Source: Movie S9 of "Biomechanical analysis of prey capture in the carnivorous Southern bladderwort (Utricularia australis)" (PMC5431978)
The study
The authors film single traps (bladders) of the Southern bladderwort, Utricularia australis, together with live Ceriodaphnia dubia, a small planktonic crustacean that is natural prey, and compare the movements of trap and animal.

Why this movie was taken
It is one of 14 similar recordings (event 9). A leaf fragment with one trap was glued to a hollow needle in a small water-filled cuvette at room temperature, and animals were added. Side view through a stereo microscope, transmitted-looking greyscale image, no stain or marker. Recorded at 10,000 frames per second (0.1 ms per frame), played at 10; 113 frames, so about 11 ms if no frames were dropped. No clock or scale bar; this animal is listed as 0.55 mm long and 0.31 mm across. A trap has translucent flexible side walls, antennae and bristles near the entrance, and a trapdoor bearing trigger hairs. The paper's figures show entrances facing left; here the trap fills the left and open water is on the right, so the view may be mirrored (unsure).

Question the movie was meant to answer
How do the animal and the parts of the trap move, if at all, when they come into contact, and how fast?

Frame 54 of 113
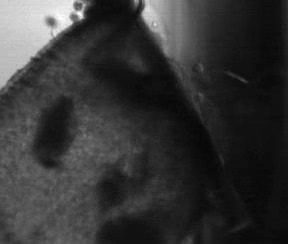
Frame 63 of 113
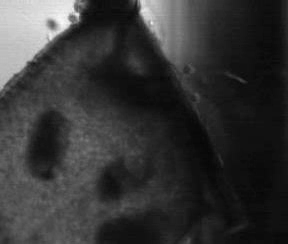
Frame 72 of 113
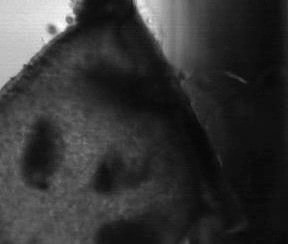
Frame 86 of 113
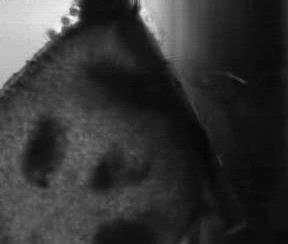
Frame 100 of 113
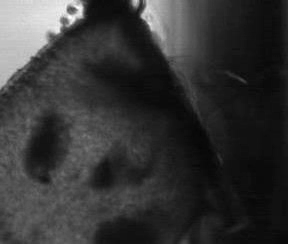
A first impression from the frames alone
Internal motion stops almost as soon as the door shuts. Seen: the prey drifts deeper at about 0.1 m/s on the body-length scale while the door is ajar. It nearly stops, together with the loose mass, within a few tenths of a millisecond of the pale wedge closing (about frame 71). Knowledge: free eddies of this size in water should take far longer than this to decay by viscosity alone. Inference: the late drift was probably not a dying vortex. It was probably carried mainly by through-flow, with the walls still expanding and inflow still entering, and that flow vanishes when its source is sealed. If so, a large part of the door's 6 ms cycle is a slow second filling phase that keeps prey moving away from a half-open door. The notes saw the stop but not that it argues against coasting circulation.

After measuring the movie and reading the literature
In one capture, prey stops as door shuts
In one bladderwort capture the swallowed water flea and loose debris come to rest within about one millisecond around the moment the trap door shuts, but in another trap the prey and a small air bubble keep circling for milliseconds after closure, so the sudden stop is not a general rule and its cause is untested.

First, what is not tested: the cause. No flow, pressure or tracer was measured in this trap, and the one tracer-like test available, an air bubble in another movie, went against the general claim.

A bladderwort trap sucks in a water flea, and its door takes some milliseconds to swing shut. The first reader noticed that the flea and a loose dark mass stopped almost as soon as the door shut, and inferred that inflowing water, not a coasting whirl, had carried them.

The stop is real in this one event. Relative to the translucent wall, the flea drifts at about 0.1 m/s until frame 66, falls to about 30% of that by frame 71 and is at rest within noise by frame 77. The pale door wedge closes over frames 67-71. So the stop takes 0.5-1 ms, begins slightly before the visible seal, and precedes the authors' full-closure mark by about 0.6 ms. The loose mass loses its remaining speed together with the flea, but had already been slowing.

The reader missed that the whole trap was swinging. About a quarter of the flea's apparent speed was the trap's, and the trap stops and reverses as the door shuts.

In this trap, cut-off inflow is plausible: an eddy half a millimetre across should last about 10 ms, and a review says the door closes during the influx of water. Against it, the fitted in-plane wall expansion shows nothing at closure, and contact with a wall, hinted at by the flipped rotation, could have halted the flea.

As a general claim it fails. Of four other movies opened, none is a clean repeat. In S4 the door region is at rest by about frames 127-135 (published closure about frame 138 by my alignment), yet a small bubble still moves at 1.8 px/frame at frame 139, 0.9 at 159 and 0.45 at 187 on a curved path, and the prey continues too. S1 slows gradually around closure. S12 leans against but is unresolved. S13 was not tracked. Published curves vary between events.

The source paper already plots this stop (Fig. S7) and notes continued travel in event 4. What is left as new is small: the wall-corrected timing, and a sharp trap-swing reversal at closure in S9. Wall drift fades near visible closure in S1 and S4 as well, but not in S12, so trap motion as a marker of the end of filling is only a hint.

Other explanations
1) Prey halted by touching a side or rear wall, about 35%. FOR: from frame 77 it co-moves with the wall to within noise, its outline had blurred (possible movement in depth), and its rotation flips at the stop as in a pivot. Events 5 and 7 stop long before closure, so stops unrelated to the door exist. AGAINST: the separate loose mass loses its remaining speed at the same time, and contact would have to coincide with the door by chance.

2) Whole-trap jolt: reversal of the trap body at closure shakes the contents relative to the wall, about 10%. It coincides, but wall speed changes by only about 0.5-0.8 px/frame, less than the prey's relative change of about 1.2.

3) Apparent stop produced by trap motion, about 5% as main cause. The swing makes up about a quarter of lab speed, but wall-relative speed still falls from 1.3 to about 0.1.

4) Ordinary decay of a swirl, about 5% in S9 (plateau, then abrupt fall), but clearly what S4 shows after closure.

5) Codec or repeated-frame artefact: rejected, refresh spikes do not match frames 66-72.

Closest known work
Nearest: PMC4717191 (opened at passages; review of U. vulgaris-type traps). Same: the door recloses during the influx of water, before full inflation, with side walls still concave. That is the core of the first reader's inference. Differs: argued from wall shape, not from prey coming to rest.

PMC5431978 (opened; the source). Same: Fig. S7 shows the stop beside closure. Differs: no wall correction, no through-flow versus coasting argument, and it favours swirls continuing after closure.

PMC5608911 (opened at passages; 19 species). Door closure (27 ms mean in U. gibba) far outlasts measured suction (1.5-3.1 ms), which speaks against a long strong filling phase in that species. No prey motion after closure in the passages read.

PMC13524955 (opened at passages; CFD of drag on C. dubia at the entrance). The passages read do not treat flow inside the trap after closure.

Vincent et al. 2011 (prey looping in U. inflata) was seen only as cited, not opened.

Left as new: the wall-corrected timing in one event, the trap-swing reversal at the same moment, and the contrast with coasting in S4.

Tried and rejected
Template tracking of prey, mass and wall against frame 72: some patches were contaminated by the prey or locked to static texture; replaced by centroids plus a robust affine wall-flow fit.

In-plane wall divergence as a sign of continued filling: zero within noise, no step at closure. It gives no support to continued filling.

S12 as a further test: the door edge could not be read and one prey tracker drifted onto the dark entrance. The other gives about 0.8 px/frame relative to the wall at frames 302-326, 0.49 at 330 and 0.17 at 334, past the published closure at about frame 309; this conflicts with Fig. S10, so I treat it as unresolved and leaning against.

Wall drift as a general marker of closure: narrowed, because S12 goes against it, and because in S1 and S4 the fade precedes the authors' full-closure mark by about 1 ms by my alignment. S13 was not tracked.

